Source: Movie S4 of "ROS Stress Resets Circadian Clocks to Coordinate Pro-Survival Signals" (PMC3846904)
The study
The authors give cultured mammalian cells a short pulse of hydrogen peroxide (typically 5 mM for 10 min) and test how the clock protein BMAL1, the heat shock factor HSF1 and their phosphorylation by the kinase CK2 bear on the response.

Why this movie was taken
It is one of a pair comparing mouse embryonic fibroblasts lacking their own BMAL1 and given back either normal BMAL1 (the other movie) or BMAL1-S90A, a mutant lacking a CK2 phosphorylation site (this movie, according to the caption). Cells were pulsed with hydrogen peroxide and filmed by time-lapse fluorescence on an LV200 microscope. Green is CellEvent Caspase-3/7 Green, which reports active caspase-3/7, used as a marker of early apoptosis. Single panel, 25 frames. The printed clock runs from 00:00 to 001:00:00; its units are not stated (perhaps days:hours:minutes, so hourly frames over one day, but this is unsure). No scale is given.

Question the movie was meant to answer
Does the number of caspase-3/7-active cells change over time after the peroxide pulse in cells carrying BMAL1-S90A, and if so, when?

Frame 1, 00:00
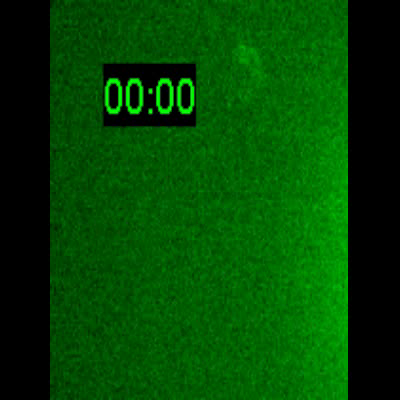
These mouse fibroblasts lack their own BMAL1 and, according to the caption, carry the S90A mutant instead. BMAL1 normally pairs with CLOCK to drive the circadian transcription loop, and other work shows that CK2 phosphorylation at serine 90 helps BMAL1 accumulate in the nucleus. HSF1 switches on chaperone genes when proteins are damaged. A peroxide pulse oxidises proteins, lipids and DNA; cells either repair this or, if mitochondria release cytochrome c, activate caspase-9 and then caspase-3/7. The reporter is a DEVD peptide joined to a DNA-binding dye: active caspase-3/7 cuts the peptide, and the freed dye lights up the nucleus. The experiment asks whether cells whose BMAL1 cannot be phosphorylated at this site enter that death programme, and when.

At the start, almost no cell shows executioner caspase activity. The field has only diffuse background, with one faint, ill-defined patch that could be a weakly positive cell, a dying cell out of focus or debris; the broad glow along one side is probably uneven background. Early silence is expected, since caspase activation usually lags the insult by hours. Caspase-negative cells are invisible here, so the frame reveals neither how many cells are present nor how healthy they are.

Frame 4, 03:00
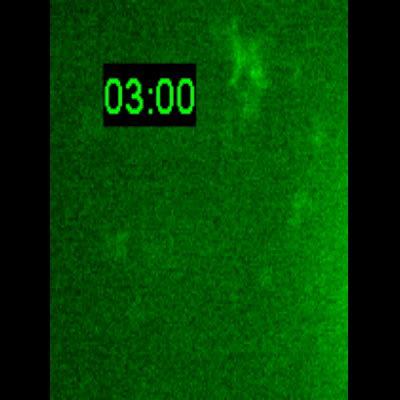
A few fibroblasts are now gaining weak reporter signal, but none yet shows the compact, bright nucleus expected of full caspase-3/7 activation. The faint patch present at the start brightened within the first clock step, then changed into a branched, elongated form. This makes a cell, or a small group of cells, more likely than inert debris. By 02:00 to 03:00 several fainter patches had joined it, scattered across the field, so the change is not confined to one cell.

Low-level caspase activity that frees a little dye is one explanation. However, the extended, process-like shape looks more like whole cell bodies than nuclei, so uptake of uncut dye with its weak residual fluorescence, or autofluorescence from oxidised cell contents, could also produce it. The drawn-out shape suggests that the brightest cell or cells are still attached rather than rounded up. Most of the field remains silent, so if apoptosis has begun, it involves very few cells so far.

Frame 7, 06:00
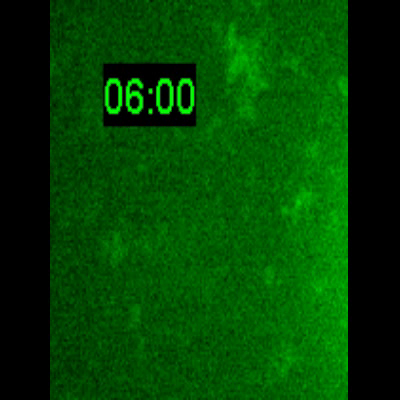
Weak reporter signal is appearing in more fibroblasts, but still none shows the abrupt, compact nuclear brightening expected of full caspase-3/7 activation. Patches that were barely visible at 03:00 have persisted and become slightly clearer. One cell or small cluster has become brighter and more elongated since 05:00, and another faint patch has emerged at a separate site, so the change remains scattered and gradual.

The first branched cell or group has not progressed toward a bright nucleus: its sharp strands have softened into a broader, diffuse patch of similar or lower brightness. In other cell types, executioner caspases usually switch on rapidly once mitochondria release cytochrome c, and the freed dye then stays on DNA. If the clock counts hours, this slow, non-nuclear signal fits dye uptake, autofluorescence or limited caspase activity better than committed apoptosis. The softening could reflect cell spreading or movement, though focus drift could mimic it.

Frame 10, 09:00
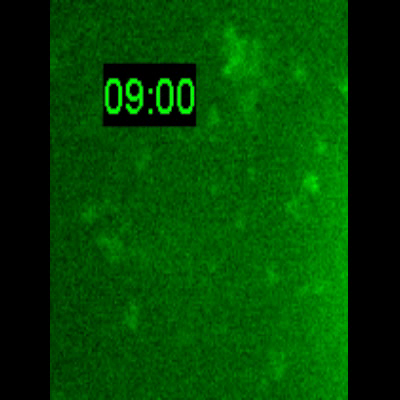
One fibroblast now gives the first plausible sign of executioner caspase activation. The elongated cell or small cluster that had been brightening was still drawn out at 07:00, but by 08:58 its strongest signal had gathered into a compact spot with nearly twice the contrast, which persists at 09:00 with a dimmer patch beside it. Caspase-3/7 freeing dye onto DNA in a condensing nucleus would do this. So would a cell body pulling in its processes: in other cells, caspase-3 cleaves ROCK1 and drives such contraction. Rounding alone could also concentrate the existing fluorescence, so commitment to apoptosis is possible here but not proven. A cell just above already held a weaker compact spot at 07:00, without brightening further, so compactness by itself is not a strong sign of death.

Elsewhere, several more cells have become weakly positive at scattered sites, so the number of detectable cells is rising slowly and out of step. The first branched group has narrowed and part of it has faded, still without a nuclear spot, which argues against sustained caspase activation there. Most of the field remains silent.

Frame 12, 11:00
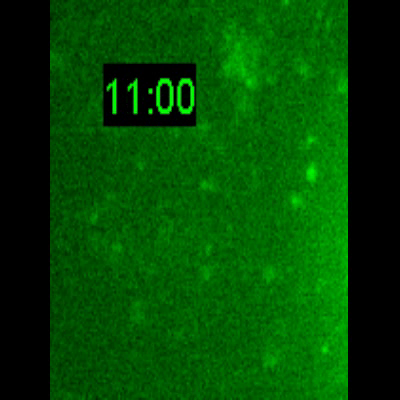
More fibroblasts now show the compact signal expected when executioner caspases free dye onto nuclear DNA, although each is still only modestly bright. The cell that condensed by 09:00 keeps its spot through 11:00 and tightens further, so a sustained change is more likely than a passing contraction. Beside it, a dim, diffuse patch gathers into a spot by 10:00 and is brighter at 11:00, suggesting that a second cell is following.

By 11:00 several small, weaker spots have appeared elsewhere, and a diffuse patch on the far side of the field has given way to a faint dot. This fits asynchronous entry into apoptosis, each cell probably reaching mitochondrial permeabilisation at its own time. Rounding of dye-loaded cells or a focus shift could also sharpen patches. The first branched group, however, has broadened into a haze with one compact spot at its edge, so the field has not sharpened uniformly. Most new spots need to persist before they count as caspase-positive cells.

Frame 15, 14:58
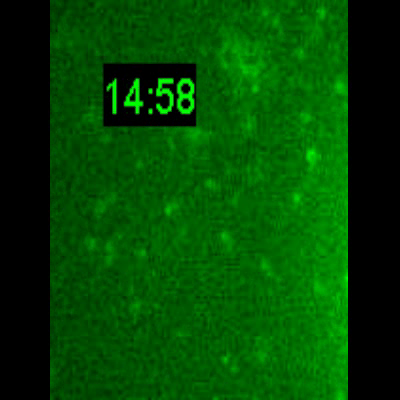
Caspase-3/7 candidates are accumulating in the fibroblasts one by one, with no synchronous wave: compact objects that stand out from background rise from about a dozen at 11:00 to about twenty at 14:58. A weak spot in the centre of the field and a pair near the lower edge appear by 13:00 and persist at 14:58, and a small cluster that emerges faintly at 12:00 is clearer by then. Their persistence makes them better candidates than transient spots. Another compact spot is new at 14:58 and still has to last.

The first condensed cell and its neighbour keep their signal without brightening further. The first cell shifts steadily while its neighbour barely moves, so this is not simple stage drift: it is either still crawling or loosely attached and being carried.

Most spots seen at 11:00 can still be followed, although one of the brighter ones near the edge is lost; that cell may have detached or left focus, or was never caspase-positive. Dim objects that last for hours while changing shape and place could equally be living cells with dye or autofluorescence in their cytoplasm. The first branched group remains hazy, with only shifting bright points, and most of the field stays silent.

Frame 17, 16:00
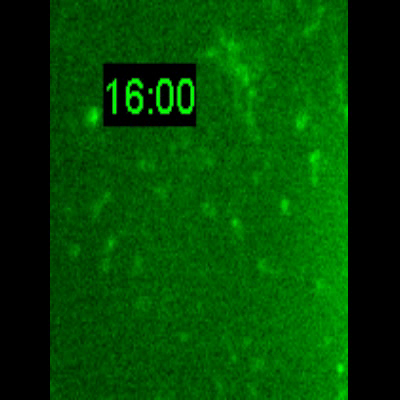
One fibroblast beside the printed clock now produces the most abrupt compact signal so far, the clearest candidate for executioner caspase activation. It was a dim, diffuse patch in the same place at 14:58 and 15:00; at 16:00 its peak stands about five times higher above background, brighter than the first condensed cell. Concentrating the existing dye by rounding would not readily raise its total visible signal about 2.5-fold, as happens here, so newly freed dye on DNA is plausible; but part of the cell may have lain under the label, and rounding or a focus change could contribute. The signal must last to count.

Other changes are weaker. The cell above the first condensed one, already compact through most of the preceding hours, spreads briefly at 15:00 and gathers again, brighter, at 16:00. A spot near the lower edge is also new and must persist. The spot that was new at 14:58 has lasted and moved.

Many cells look attached and motile. The first condensed cell stops travelling and trails a tail, while its neighbour starts to shift. The first branched group regains long strands, though better focus could reveal the same strands. The central spot and the low pair fade, so persistence over a few frames is weak evidence for caspase activation, and losses now roughly offset gains.

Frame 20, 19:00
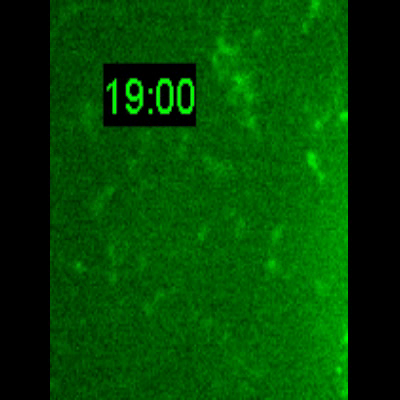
The fibroblast with the strongest signal does not keep it: the cell beside the clock is still bright at 17:00, halves by 18:00 and by 19:00 is again a diffuse haze in the same place, close to its earlier level. Dye freed onto DNA should normally persist, so a temporary rounding followed by re-spreading, perhaps even a division, fits well; a dying cell whose contents leaked, or a focus change, cannot be excluded.

The first cell to condense stays bright through 19:00 and grows a tail that swings, so it has held its compact signal for about ten hours and remains a lasting caspase-3/7 candidate, although a moving tail suggests an attached cell. Its neighbour, the second to condense, travels away through the group, then dims and lengthens by 19:00, as a motile fibroblast would when it spreads again. Near its path, a dim cell present since early in the recording becomes brighter and more compact.

The central cell that was compact at 16:00 loses almost half its signal within one clock step and keeps fading. In the first branched group, one point condenses at 17:00 to 18:00 to about the brightness of the first condensed cell, then softens. The spot at the field's edge lasts from 17:00. Many weak objects persist for hours, but their number no longer rises.

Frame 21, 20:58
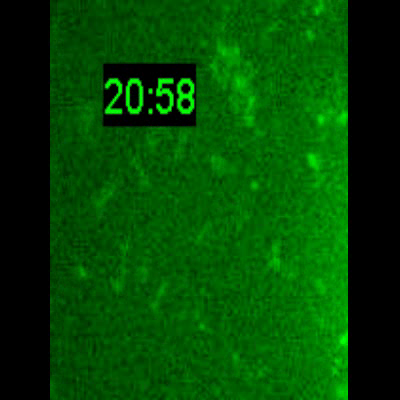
The fibroblasts still show no population-wide switch to executioner caspase activity; instead, a few cells gain compact signal while others lose it. Beside the lasting spot at the field's edge, a slightly drawn-out cell that has been visible since the early hours gathers into a brighter point, and a small isolated spot has appeared between the first branched group and the centre. Caspase-3/7 freeing dye in a condensing nucleus could explain both, but so could rounding of dye-loaded or autofluorescent cells, and both must last.

The tailed cell, the first to condense, keeps its main spot as its tail fades, so it may be retracting the process. It has now held compact signal for about twelve hours and remains the most durable caspase-positive candidate, although it has not brightened as full activation would predict. Its travelling neighbour appears to reach the dim cell that had become compact at 19:00, and the two line up as one longer streak; cells crawling into contact explain this better than a nucleus unfolding. Several faint elongated cells seem to change shape or orientation, suggesting attached, motile cells, although this frame is smoothed by compression and the faintest streaks are unsure. The first branched group spreads again into haze with shifting bright points. Any net increase is small.

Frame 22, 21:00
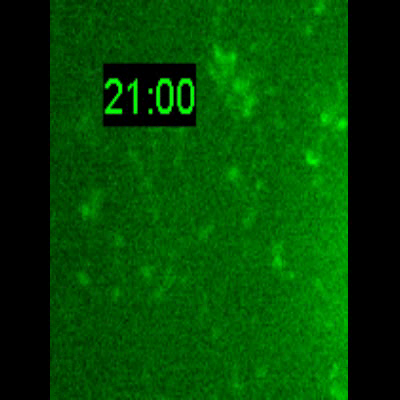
Individual fibroblasts continue to round up or spread, without a shared switch to executioner caspase activity. An elongated cell on the side opposite the bright edge gathers most of its signal into a compact end with a short tail, and the diffuse cell below the first branched group becomes a brighter spot. Both are new caspase-3/7 candidates, but retraction of a dye-loaded or autofluorescent cell would look the same. The pair near the edge persists, which slightly strengthens its case, and the tailed cell keeps its signal.

Against these gains, the small isolated spot dims, a bright spot on the lower edge disappears, and several faint elongated cells break up or fade. The first branched group only redistributes its bright points.

These movements resemble those of a full clock step, so two minutes is doubtful as the true interval. If the step is really longer, ordinary fibroblast motility could explain them; the net positive count barely changes.

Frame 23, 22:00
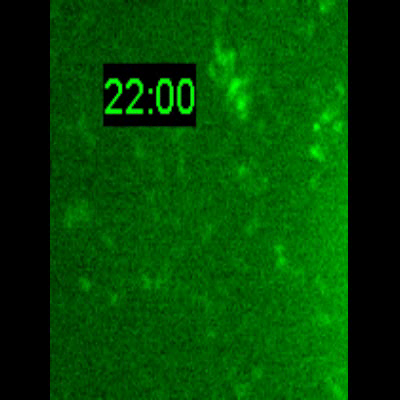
The fibroblasts still show no lasting, population-wide executioner caspase activation, and the candidates diverge. The cell opposite the bright edge, which had gathered into a compact end with a tail, spreads back into a dim haze. A nucleus holding freed, DNA-bound dye should not lose signal so readily, so reversible rounding of a dye-loaded or autofluorescent cell is the better reading, although a focus change could contribute. The spot below the first branched group loses only a little signal and stays compact, so it survives as a candidate.

The first branched group gains most: its total signal rises by over a third and its lower part draws together into two adjoining bright points, the brighter matching or exceeding any single cell now in view. This is its strongest concentration so far and could mark late caspase-3/7 activation, but strands remain and an earlier bright point there softened.

Near the edge, the tailed cell keeps its signal, and a second compact point about as bright appears beside the lasting one, with a weaker third at the margin. These may be newly condensing cells, fragments of one cell or a newcomer that crawled in. Bright compact signals have therefore increased slightly, in a few cells, without a wider response.

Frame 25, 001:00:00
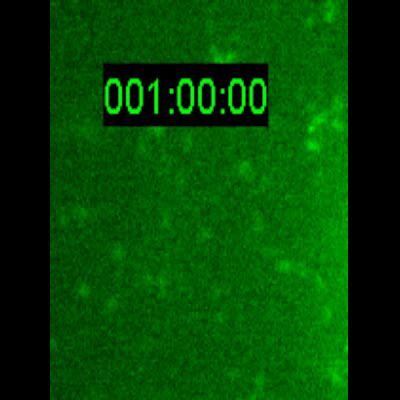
The fibroblasts finish the recording without a lasting, population-wide switch to executioner caspase activity. The clock passes from 23:00 to one day, so it almost certainly counts hours, and 20:58 was probably a full hourly step before 21:00. That leaves ample time for bright nuclei to accumulate if many cells had activated caspase-3/7.

The first branched group keeps its two adjoining bright points at 23:00, slightly dimmer; the label then hides them, so their fate is unknown. Near the edge, the two compact points stay bright at 23:00 and are then linked by a strand, which could be contact or spreading of attached cells. The tailed cell just below them, the first to condense, is still compact after about sixteen hours. All three lose some signal in the last step, as does the cell below the branched group, so a shared cause such as focus may contribute. Further down, the two cells that had lined up earlier end as one spot with a thin tail.

Over the day, detectable objects rise mainly until about 15 to 16 hours, then level off. In the companion movie of normal BMAL1, compact spots stand out more clearly from the dim cell haze, mostly stay in place for hours, and grow from one at 06:00 to roughly ten. Because display scaling differs and each movie is one field, this comparison shows neither protection nor sensitisation by S90A; cells that died by necrosis or detached would also go uncounted.

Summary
After a peroxide pulse, fibroblasts either repair oxidised proteins, lipids and DNA or commit to death. In the mitochondrial route, released cytochrome c leads to caspase-3/7 activation, which frees the reporter dye to bind nuclear DNA. BMAL1, which CK2 phosphorylates at serine 90, and HSF1, which drives chaperone genes, are the studied links between clock and stress defence; S90A enters the nucleus poorly in other work (PMC12830586), but neither protein is visible here.

At 00:00 the cells are almost silent apart from one faint patch. Weak, scattered signals appear by 03:00 and increase through 06:00. A cell that condenses by about 09:00 keeps its compact signal to the end, and more candidates appear one by one until about 15:00 to 16:00. The most abrupt event is a cell that brightens about fivefold at 16:00, then returns to haze by 19:00. Afterwards gains and losses roughly balance, although a few compact points near the edge and in the first branched group become bright at 22:00 to 23:00. Many dim signals persist for hours while moving and changing shape, so they probably come from attached cells, with executioner caspase activation limited to few cells at most.

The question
The movie answers partly. Detectable compact objects rise from none clearly above background at 00:00 to about a dozen at 09:00 to 11:00 and twenty or more by 15:00 to 16:00, then stay near twenty until 23:00. The last frame has fewer, but its wider label hides part of the field and several signals dim together. I see a modest, asynchronous rise between about 3 and 16 hours, then a plateau, without a sustained wave.

How many of these objects are truly caspase-3/7-active is unclear, because most signals are weak, often elongated and sometimes reversible, and the total cell number is invisible. In the companion movie of normal BMAL1, clear spots go from one at 06:00 to roughly ten by the end, with more contrast over the dim cell haze. Here more objects are detectable, but few look like those spots. Display scaling differs between the movies and each shows one field, so an effect of S90A cannot be read from them alone.

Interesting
First, the strongest signal is reversible: the cell that flares at 16:00 is diffuse again, in the same place, three hours later, and another rounds at 21:00 and spreads by 22:00. This could mean temporary rounding of dye-loaded cells, perhaps in division, leakage from a dying cell, or, more speculatively, survival after sublethal caspase activity. I am fairly confident of the changes, less so of the cause. A nuclear label, a caspase inhibitor and a no-dye control would separate these.

Second, the first condensed cell and its neighbour part ways. The first keeps a compact signal for about sixteen hours while growing and losing a tail; the second crawls off, dims, and lines up with another cell. Lasting signal fits DNA-bound dye, yet the tail suggests an attached cell. Phase contrast would tell whether it was alive.

Third, the first branched group stays detectable from early on, forming strands, haze and, at 17:00 to 18:00 and 22:00 to 23:00, bright compact points. It could be a cluster of stressed cells with autofluorescent contents or unusual dye uptake, with late caspase activation in some of them. Its persistence is clear while visible, its identity is not; membrane labelling and a permeability dye would help.

